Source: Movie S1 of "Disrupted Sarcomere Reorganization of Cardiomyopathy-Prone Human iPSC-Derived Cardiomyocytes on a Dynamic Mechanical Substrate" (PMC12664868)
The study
The authors culture single cardiomyocytes derived from human induced pluripotent stem cells (hiPSC-CMs), wild-type or lacking the cardiomyopathy gene BAG3, on a shape memory polymer. The polymer is either pre-stretched by 40% and recovers its shape when warmed to 37 °C (dynamic), or never stretched (static). They compare sarcomere structure and contractile function.

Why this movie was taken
It is one of four example recordings (two genotypes, two substrates) for motion-tracking analysis of contraction. This one should be a wild-type cell on the static substrate. Single panel, brightfield, no fluorescent marker; grey levels are transmitted light only. Functional recordings were made 24 h after the switch to 37 °C, at 41 frames per second for 10 s. The file has 293 frames, some repeated, so its real timing is uncertain. No clock or scale bar is visible in the frames shown.

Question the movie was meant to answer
What contractile motion, if any, does this single cell show, where in the cell, and with what rate and regularity?

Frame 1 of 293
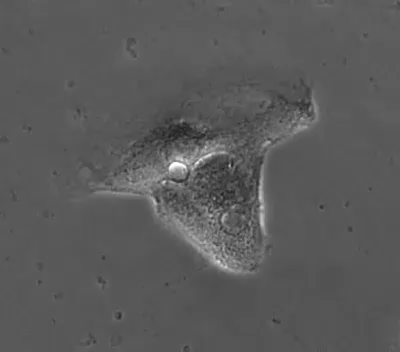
This is a single human iPSC-derived cardiomyocyte, probably the wild-type cell on never-stretched polymer, and so the baseline against which BAG3 loss and substrate shape change are compared. Such cells typically beat without a nerve or pacemaker: spontaneous depolarisation opens L-type calcium channels, calcium entry triggers further release from the sarcoplasmic reticulum, and calcium bound to troponin lets myosin pull on actin until calcium is pumped away again. BAG3, a co-chaperone at Z-discs, helps clear damaged sarcomere proteins. Motion tracking will ask where this cell shortens, how often and how evenly.

The cell is well spread and anchored, drawn out into two tapering arms and a broad, blunt lobe. Its inward-curving margins between these ends suggest tension carried between adhesions, though resting actomyosin tone could produce that without beating. A round outline in the lobe is probably the nucleus, surrounded by granular cytoplasm likely rich in mitochondria and vesicles. The curved ridge across the middle may be the edge of a thicker cell body, or of a second, overlapping cell; the refractile sphere beside it could be a vacuole, bleb or attached debris. Myofibrils are not resolved, so their alignment is unknown, and one frame cannot distinguish contraction from relaxation.

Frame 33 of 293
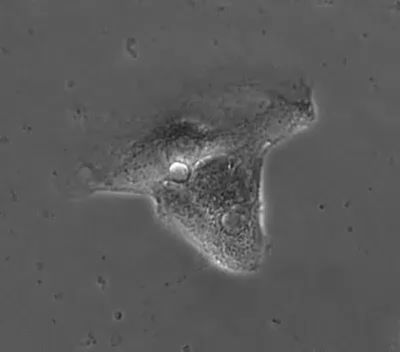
The cell starts its first visible contraction near the end of this interval, at about frame 31, and by frame 33 has made roughly 70% of its shortening. The motion converges on the middle of the cell: the refractile sphere, the dark upper body and the granular cytoplasm beside the sphere's arm move inward, the curved ridge drops toward the nucleus-like outline, and on the opposite side the far arm and the notch where it joins the lobe are drawn in as well. The sphere travels with the cytoplasm, so it is probably in or fixed to the cell. Debris on the polymer has not moved, so stage drift is unlikely.

The tips, lobe and nucleus-like outline move least. The cell is therefore probably shortening between adhesions at its ends, with myofibrils pulling across the whole body. Such a change within a few frames fits myosin cross-bridges engaging after a calcium release, and is too fast for crawling.

Frame 1 now reads as nearly relaxed. The notch settles very slightly outward over the first 20 frames, which could be the tail of an earlier, unrecorded beat. One onset gives neither rate nor regularity.

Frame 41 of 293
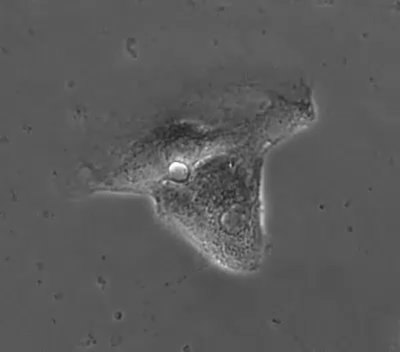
The cell completes its shortening, holds it only briefly and is already half relaxed by the end of this interval. Contraction peaks at about frame 36 and holds until about frame 38; the ridge and granular cytoplasm then move back, and the refractile sphere, which leads the recoil, has lost most of its displacement by frame 41. On the opposite side, the notch between the far arm and the lobe is still about four-fifths drawn in. The two sides shorten together but do not let go together.

A short plateau followed by slower return fits calcium staying bound to troponin while SERCA and the sodium-calcium exchanger clear it, with cross-bridges detaching progressively. The uneven release suggests that myofibrils on the far side keep their tension longer, or that adhesion and stiffness differ across the cell; the movie cannot separate these.

The tips of the arms have moved far less than the body, supporting internal shortening between anchored ends. Beat duration, rate and regularity are still unknown.

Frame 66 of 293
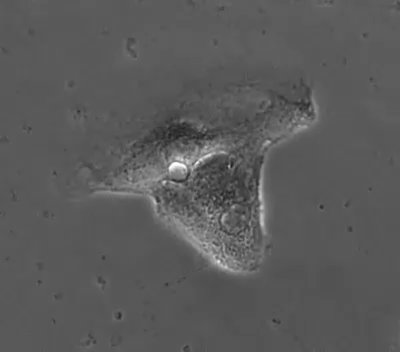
The cell finishes its main recoil early in this interval, but unevenly, and then settles slowly. Between about frames 41 and 49 the curved ridge rises back into its raised arch. The refractile sphere, the granular cytoplasm beside it and the base of the sphere's arm overshoot: they pass outward beyond their resting place by about frame 45, then creep back until roughly frame 56 to 60. Meanwhile the notch and far arm on the opposite side release late and are near rest only by about frame 66.

Calcium has probably fallen low enough for troponin to block cross-bridge binding again, while titin, the cytoskeleton and the fixed adhesions spring the shortened region back. The overshoot fits a tug-of-war, in which the side that relaxes first is briefly stretched by the side still holding tension, though viscoelastic rebound could add to it. The return argues against lasting retraction or crawling.

The ridge's twitch spans roughly 18 frames, but mechanical rest takes about 30 to 35 frames from onset. Without a second beat, rate and regularity remain unknown.

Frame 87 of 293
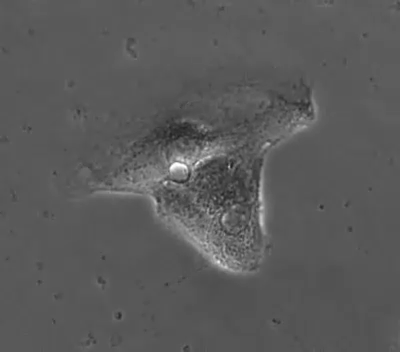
The cell fires a second beat at the end of this interval, after resting through frame 84. By frame 87 it has made about four-fifths of its shortening: the curved ridge has dropped toward the nucleus-like outline, the refractile sphere and upper body have moved toward the cell's middle, and the far arm and its notch have been drawn in from the other side. The tips and lobe move much less. The same regions converge as in the first beat, so the same contractile apparatus is probably recruited each time, pulling between stable adhesions.

The two onsets lie about 53 frames apart. That would be about 1.3 s at 41 frames per second, or about 1.8 s if these 293 frames cover the full 10 s. The long quiet phase fits slow diastolic depolarisation reaching threshold again, though external pacing could look the same. Regularity needs a third beat.

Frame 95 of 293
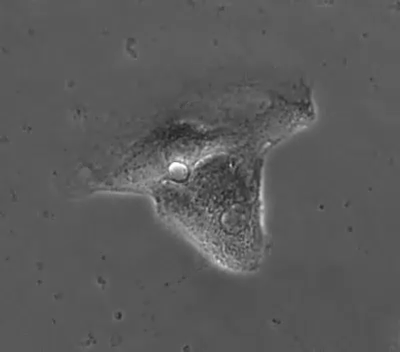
The cell completes its second contraction, peaking at about frame 90, and then relaxes. From about frame 91 to 95 the ridge lengthens and rises toward its resting arch, and the refractile sphere returns almost to its resting place, while the notch and far arm opposite keep most of their inward displacement. The return is gradual, whereas most of the shortening took only two or three frames. That fits troponin losing calcium as SERCA and the exchanger clear it, with cross-bridges detaching progressively while elastic elements restore length.

The brief hold, the slower recoil and the earlier release on the sphere's side all repeat the first beat. The unevenness is therefore probably a property of this cell's layout, such as how its myofibrils and adhesions are distributed, and not a chance failure of one region. Brightfield shows neither calcium nor force. The tips and nucleus-like outline shift only slightly. About two-fifths of the overall displacement remains at frame 95, so the second beat's full duration is still open.

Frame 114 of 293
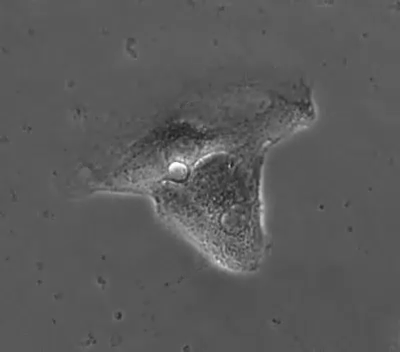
The cell completes its second relaxation early in this interval and then settles. The ridge is back in its smooth arch by about frame 98 to 99. As in the first beat, the refractile sphere and the cytoplasm beside it overshoot outward, most strongly near frame 99 to 100, while the notch and far arm on the other side are still drawn in. The two then converge slowly on their resting places and are close to them by frame 114, with no new shortening.

The ridge's second twitch lasts roughly 14 frames, but the slow settling lasts about twice as long. The repeated overshoot supports a side that relaxes first being stretched by one that relaxes later, probably followed by slow viscoelastic recovery. There is no visible build-up of residual shortening, which suggests that calcium is cleared well enough between beats for the cross-bridges to let go, though a small remaining tone would not be visible.

If the first interval repeats, the third onset should come near frame 138; its timing will be the first test of regularity.

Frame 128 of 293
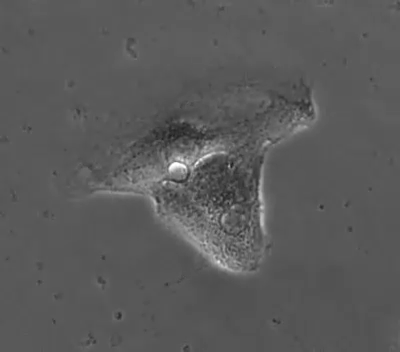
The cell stays relaxed throughout this interval, with only the last faint settling of the far arm still detectable. The curved ridge keeps its raised arch, and the refractile sphere, nucleus-like outline, granular cytoplasm and arm tips hold their positions through frame 128. A full twitch takes at least about 13 frames, so one is unlikely to have been missed here.

About 29 frames have passed since the main recoil finished, approaching the roughly 35 frames before the second beat. No early extra beat has interrupted this rest, and no small local twitching is visible. That gives no sign of calcium leaking from the sarcoplasmic reticulum strongly enough to engage cross-bridges, though weaker calcium sparks would be invisible in brightfield. The membrane is probably still drifting toward threshold, unless an external pacer sets the timing.

About 43 frames have passed since the second onset, so a third near frame 138 remains possible and regularity is still untested.

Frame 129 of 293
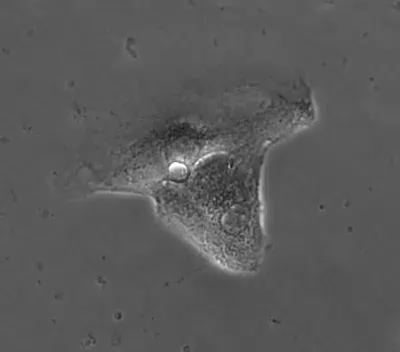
The cell remains relaxed across this single-frame step, with no sign of a third beat yet. The curved ridge keeps its raised arch, and the refractile sphere, nucleus-like outline and arm tips stay in place. The fine granular texture looks slightly different throughout the cell, but the debris and bare polymer change in the same way, so this is probably video compression rather than cytoplasmic movement.

The earlier onsets displaced the ridge and the sphere together within a few frames, and neither has started to move here. Calcium near the myofibrils is therefore probably still too low to engage enough cross-bridges for visible shortening. About 44 frames have now passed since the second onset, still short of the first interval of about 53, so this continued rest does not yet suggest a late or irregular beat.

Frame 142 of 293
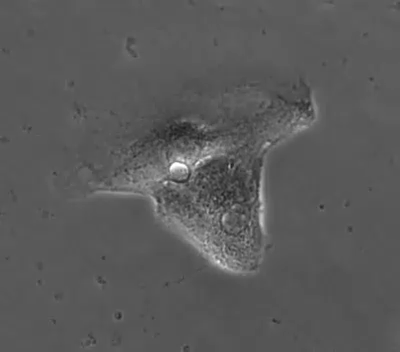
The cell fires its third beat at the end of this interval, close to the time predicted from the first interval. It rests through frame 139, starts to shorten at frame 140 and has made about three-quarters of its shortening by frame 142. The curved ridge drops and the refractile sphere moves toward the cell's middle, while the far arm and its notch are drawn in from the opposite side; the tips and lobe shift much less. So steep a start fits calcium release rapidly engaging cross-bridges, again probably in the same myofibrils.

The second and third onsets lie about 55 frames apart, against 53 for the first interval. This is the first evidence of near-regular beating, at roughly 45 beats per minute if frames are 1/41 s apart, or about 32 if the file spans 10 s. An intrinsic oscillator could set this rhythm, but steady external pacing would look much the same, and two intervals cannot define its variability.

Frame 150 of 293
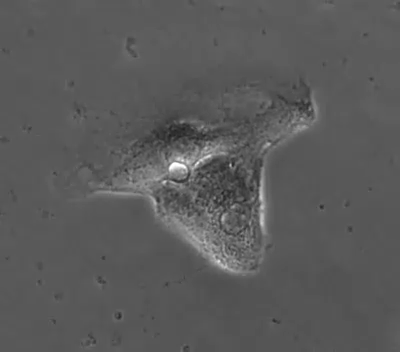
The cell completes its third contraction, holds it briefly and then relaxes nearly halfway. Shortening peaks at about frame 144 to 145. From about frame 147 the curved ridge lengthens and rises, and by frame 150 the refractile sphere is almost back at its resting place, while the notch and far arm opposite are still largely drawn in. Activation again outpaces recovery, as expected if calcium release is abrupt but its removal and cross-bridge detachment take longer.

Recoil begins roughly 7 frames after onset, close to the 6 to 7 frames of the first two beats, and again starts on the sphere's side. The cell therefore seems to repeat the time course and the spatial order of each twitch, probably because a similar calcium load reaches the same myofibrils each time, though brightfield cannot show this. The tips have shifted much less than the body. A little over half of the displacement remains, so the third beat's total duration is still open.

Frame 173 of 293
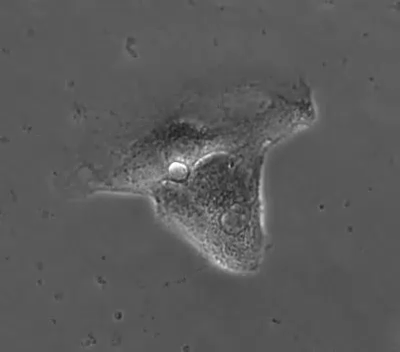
The cell makes the larger part of its third recoil early in this interval and then settles. Between about frames 150 and 156 the curved ridge rises back into its smooth arch. The refractile sphere, the cytoplasm beside it and the base of its arm overshoot outward near frame 154 to 156, while the far notch is still partly drawn in; both sides then creep back and are close to rest by frame 173. There is no extra or partial contraction.

The ridge's third twitch lasts roughly 14 to 17 frames, similar to the first two, and again leaves no visible residual shortening. The overshoot has now followed all three beats, so it is part of this cell's normal cycle. With onsets 53 to 55 frames apart, active shortening takes about a quarter of each cycle and slow settling perhaps another third. The rest probably gives SERCA time to refill the sarcoplasmic reticulum and L-type calcium channels time to recover from inactivation, though neither is visible here.

If the rhythm holds, a fourth onset should fall near frames 193 to 196.

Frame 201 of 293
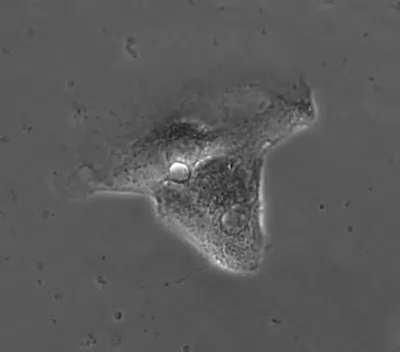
The cell fires its fourth beat at the end of this interval, slightly later than the earlier intervals predicted, after resting through frame 198. By frame 201 it has made about four-fifths of its shortening: the curved ridge has dropped and lost its continuous bright line, the refractile sphere and upper body have moved toward the cell's middle, and the far arm and its notch have been drawn in to meet them. The tips shift much less, so the same regions are again shortening between fixed adhesions.

The third and fourth onsets lie about 59 frames apart, after intervals of 53 and 55. The average is about 56 frames, or roughly 44 beats per minute at 41 frames per second and about 31 if the file spans 10 s. No beat is skipped or added, but the interval varies by several frames, which suits a free-running cell better than a fixed pacer.

In other hiPSC-CMs, weak inward-rectifier potassium current leaves the membrane depolarised and spontaneously active, while the size of the HCN current is debated (PMC10751953). Calcium cycling through the sodium-calcium exchanger may also contribute.

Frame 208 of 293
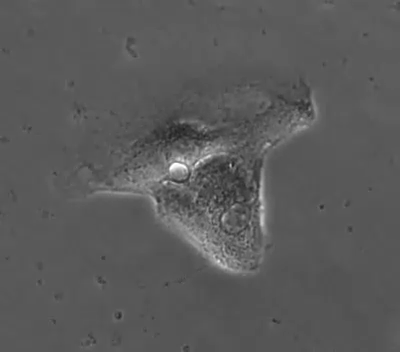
The cell reaches the peak of its fourth contraction and begins to relax. Shortening peaks at about frame 204, and is the largest so far, about 12 to 20% beyond the first three beats. It also follows the longest interval, so the sarcoplasmic reticulum may have loaded more calcium, although one beat is too little to establish this. From about frame 206 to 208 the ridge rises and the refractile sphere edges away from the cell's middle, while the far notch stays fully drawn in. Recoil thus begins roughly 7 frames after onset, as before, so relaxation shows no sign of slowing from beat to beat. Cross-bridges are probably detaching as calcium leaves troponin.

The cell's body shortens by roughly 2 to 3% between its two sides, whereas the outer arm regions approach each other by only about 0.5%. Firm adhesions may therefore make the twitch nearly isometric at the cell's ends, so much of the force could go into tension. Displacement alone would then be a poor guide to force. Full recovery remains to be confirmed.

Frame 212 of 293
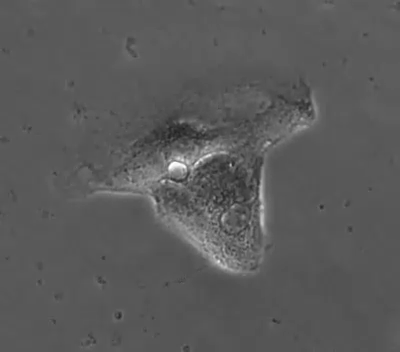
The cell makes most of its fourth recoil in this interval. Between frames 208 and 212 the overall displacement falls from about 70% of its peak to less than 10%: the curved ridge rises into its resting arch, and the refractile sphere moves back so far that it overshoots outward beyond its resting place. The notch between the far arm and the lobe has also begun to let go but is still about two-fifths drawn in. The recoil is thus fast in this window, and it is the far side alone that lags.

Such a return fits cross-bridges detaching together as calcium falls and elastic elements restoring length, with the sphere's side then pulled past rest by tension remaining opposite. Displacement alone cannot separate late detachment from slow passive recovery.

The fourth twitch of the ridge lasts roughly 13 to 14 frames from onset, close to the second and third. The tips and lobe show no slippage. At the same rhythm, a fifth onset should come near frames 252 to 258.

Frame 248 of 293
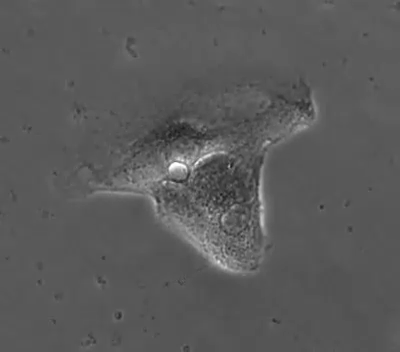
The cell settles slowly and then rests, with the ridge's twitch already over by frame 212. Over roughly the first 20 frames of this interval the refractile sphere and the cytoplasm beside it creep back from their outward overshoot, while the notch and far arm opposite release the last of their inward displacement. From about frame 235 to 248 everything holds still. The drift is slow and runs in opposite directions on the two sides, unlike the fast, converging shift that marks an onset, so it is not a new contraction.

The slow phase probably reflects viscoelastic recovery of the cytoskeleton, the last late-relaxing myofibrils letting go, or both. Calcium around the myofibrils is probably too low to engage enough cross-bridges for visible shortening, while the sarcoplasmic reticulum remains loaded for the next release. About 49 frames have passed since the fourth onset, so a fifth beat is not yet late. No extra twitch appears.

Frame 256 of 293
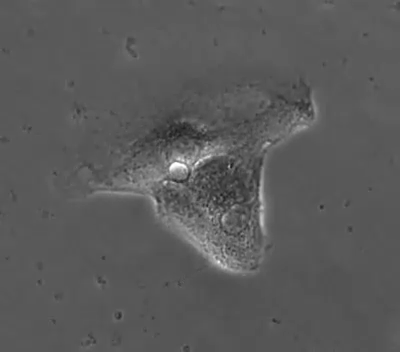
The cell fires its fifth beat at the very end of this interval, on schedule. It rests until about frame 254 or 255, then by frame 256 reaches roughly half of its full shortening. The curved ridge drops, its bright edge fades at one end, the refractile sphere moves toward the cell's middle, and the notch and far arm are drawn in from the other side, slightly ahead of the sphere. The tips, lobe and nucleus-like outline move less. So sharp a start is expected if calcium release recruits cross-bridges across the cell almost at once.

This onset comes about 56 frames after the fourth. The four intervals are about 53, 55, 59 and 56 frames, averaging 56, or roughly 44 beats per minute at 41 frames per second and about 31 if the file spans 10 s. The rhythm is steady but not clock-like, varying by about 5%, which favours intrinsic firing without excluding external pacing.

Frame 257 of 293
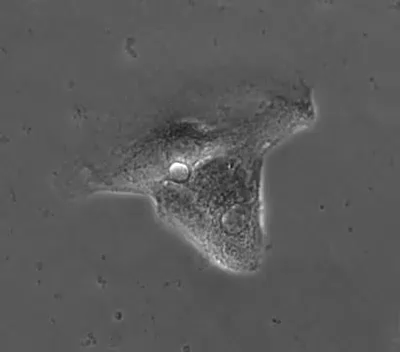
The cell carries its fifth contraction from about half to nine-tenths of its full shortening in this single frame, supporting the reading that frame 256 caught the shortening under way. The curved ridge loses more of its bright upper edge and drops, the dark upper body is reshaped, the refractile sphere moves farther toward the cell's middle, and the notch at the base of the far arm reaches its full inward position. The tips and lobe move much less, so the pull again falls between fixed adhesions. More cross-bridges are probably being recruited as calcium spreads along the myofibrils and binds troponin, although the cell's thickening may contribute to the changed contrast.

The finer granular texture is not evidence of motion, because the debris on bare polymer sharpens too, probably through video compression, which also makes the exact size of this step uncertain. The peak is not yet established, while the well-timed onset and near-regular rhythm stand.

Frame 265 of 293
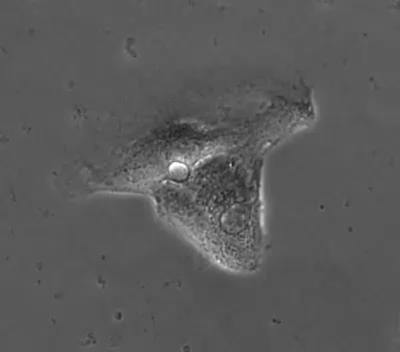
The cell reaches the peak of its fifth contraction almost at once and then begins to relax. Through about frame 260 the curved ridge stays low and broken, little changed from frame 257, so most of the shortening took only two or three frames. From about frame 262 to 265 the ridge lengthens and rises into a smoother arch, and the refractile sphere moves away from the cell's middle, while the notch and far arm opposite stay largely drawn in.

Recoil thus starts roughly 6 to 8 frames after this well-timed onset, in line with the earlier beats, and again begins on the sphere's side. Fast shortening, a brief hold and slower return fit abrupt calcium release followed by more gradual uptake and cross-bridge detachment. The tips shift only slightly, so elastic recoil between fixed adhesions probably restores the shape.

About half of the displacement remains at frame 265, so full recovery is not yet confirmed. At the same rhythm, a sixth onset would come near frame 312, after the recording ends.

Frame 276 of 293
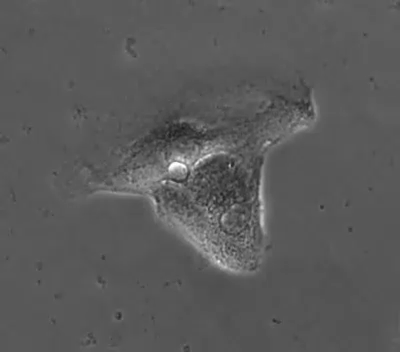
The cell makes the second half of its fifth recoil early in this interval and then settles. From frame 265 to about frame 269 the curved ridge rises and its bright edge lengthens into the resting arch. The refractile sphere and neighbouring cytoplasm overshoot outward near frame 269 to 270 and then creep back, while the notch and far arm opposite, still well drawn in at frame 270, let go more slowly. By frame 276 both sides are approaching rest but have not quite reached it.

Because this onset was caught to within a frame, it gives the best duration for the main twitch: about 14 frames, or 0.34 s at 41 frames per second, and nearer 0.48 s if the file spans 10 s. That is about a quarter of each cycle. The overshoot after all five beats makes uneven relaxation a stable feature of this cell. The tips return close to their earlier positions, so five beats have left no visible residual shortening or slipped adhesions.

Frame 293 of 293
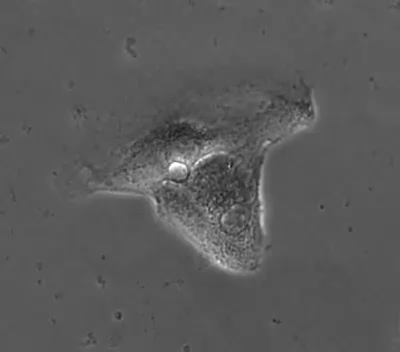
The cell stays relaxed to the end of the recording, finishing only the slow settling of its two sides, with the curved ridge in its raised arch and the refractile sphere and arm tips back close to their earlier resting places. With about 37 frames passed since the last onset, no sixth beat was yet due, so the silence is not a pause in rhythm. Calcium near the myofibrils is probably low while the sarcoplasmic reticulum stays loaded and the membrane drifts toward threshold.

Over the whole movie, the cell makes five similar twitches at intervals of about 53, 55, 59 and 56 frames, roughly 44 per minute at 41 frames per second or about 31 if the file spans 10 s. No extra or skipped beats appear. Motion converges on the cell's middle from both arms, largest beside the sphere and at the notch of the far arm, and smallest at the tips and lobe; where it is visible need not be where force is greatest. The variation between intervals favours intrinsic firing, but external pacing is not excluded.

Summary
A single human iPSC-derived cardiomyocyte, probably wild-type on static polymer, makes five brief, similar twitches between anchored ends. Contractions begin near frames 31, 85, 140, 199 and 256. In each, the cell's body converges on its middle within a few frames: the refractile sphere and cytoplasm beside it move inward, the curved ridge drops, and the far arm and the notch at its base are drawn in from the other side. The main twitch lasts about 14 frames (0.34 s at 41 frames per second, longer if the file spans 10 s); the first, at about 18, is longest. Relaxation is slower and uneven. The sphere's side lets go first and overshoots its resting place, the far side lags by several frames, and both creep to rest by about 30–35 frames after onset. No residual shortening or slipped adhesion builds up.

In cardiomyocytes generally, depolarisation opens L-type channels, sarcoplasmic reticulum calcium activates troponin and myosin, and SERCA and the sodium-calcium exchanger then clear the calcium. The fast rise and slower fall fit this cycle, but brightfield shows neither voltage, calcium nor force.

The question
The movie answers this partly. The cell clearly contracts, by roughly 2–3% across its body but only about 0.5% between its outer arms. Motion is largest beside the sphere and at the far notch, and smallest at the tips, lobe and nucleus-like outline. Frames 28–36, 84–90, 139–145, 198–204 and 255–260 show shortening; frames 90–114 and 260–293 show recoil, overshoot and settling. Intervals of about 53, 55, 59 and 56 frames make the rhythm steady to about 5%, with no extra or skipped beats: about 44 per minute at 41 frames per second, or about 31 if the file spans 10 s. The true rate is unsettled. That variation, and the different rates in the three companion movies, favour spontaneous firing without proving it. One cell cannot show genotype or substrate effects.

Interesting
First, relaxation is asynchronous in all five beats: the side that relaxes first is apparently stretched past rest by the side still under tension. I am confident of the pattern, less of the cause, since viscoelastic rebound could contribute. In other hiPSC-CMs, sarcomeres on stiffer gels compete in a tug-of-war and can overextend as contraction ends (PMC13574337). Live imaging of α-actinin-labelled sarcomeres, with calcium, would test whether the same happens here.

Second, the cell's ends barely approach each other, so much of its force may become tension, and motion tracking could underestimate contractility. This is moderately likely. Traction force microscopy on a compliant gel would test it. The largest twitch, the fourth, also follows the longest interval, a weak hint that longer rest loads more calcium.

Third, the cell may not be a simple mononucleate one. The ridge could be the edge of an overlapping cell, and a faint oval in the thin upper sheet might be a second nucleus. This is a weak inference. Both sides start to shorten within about a frame or so of each other, so two cells would have to be tightly coupled. DNA and membrane stains, plus N-cadherin or connexin 43, would distinguish one binucleate cell from two coupled cells.

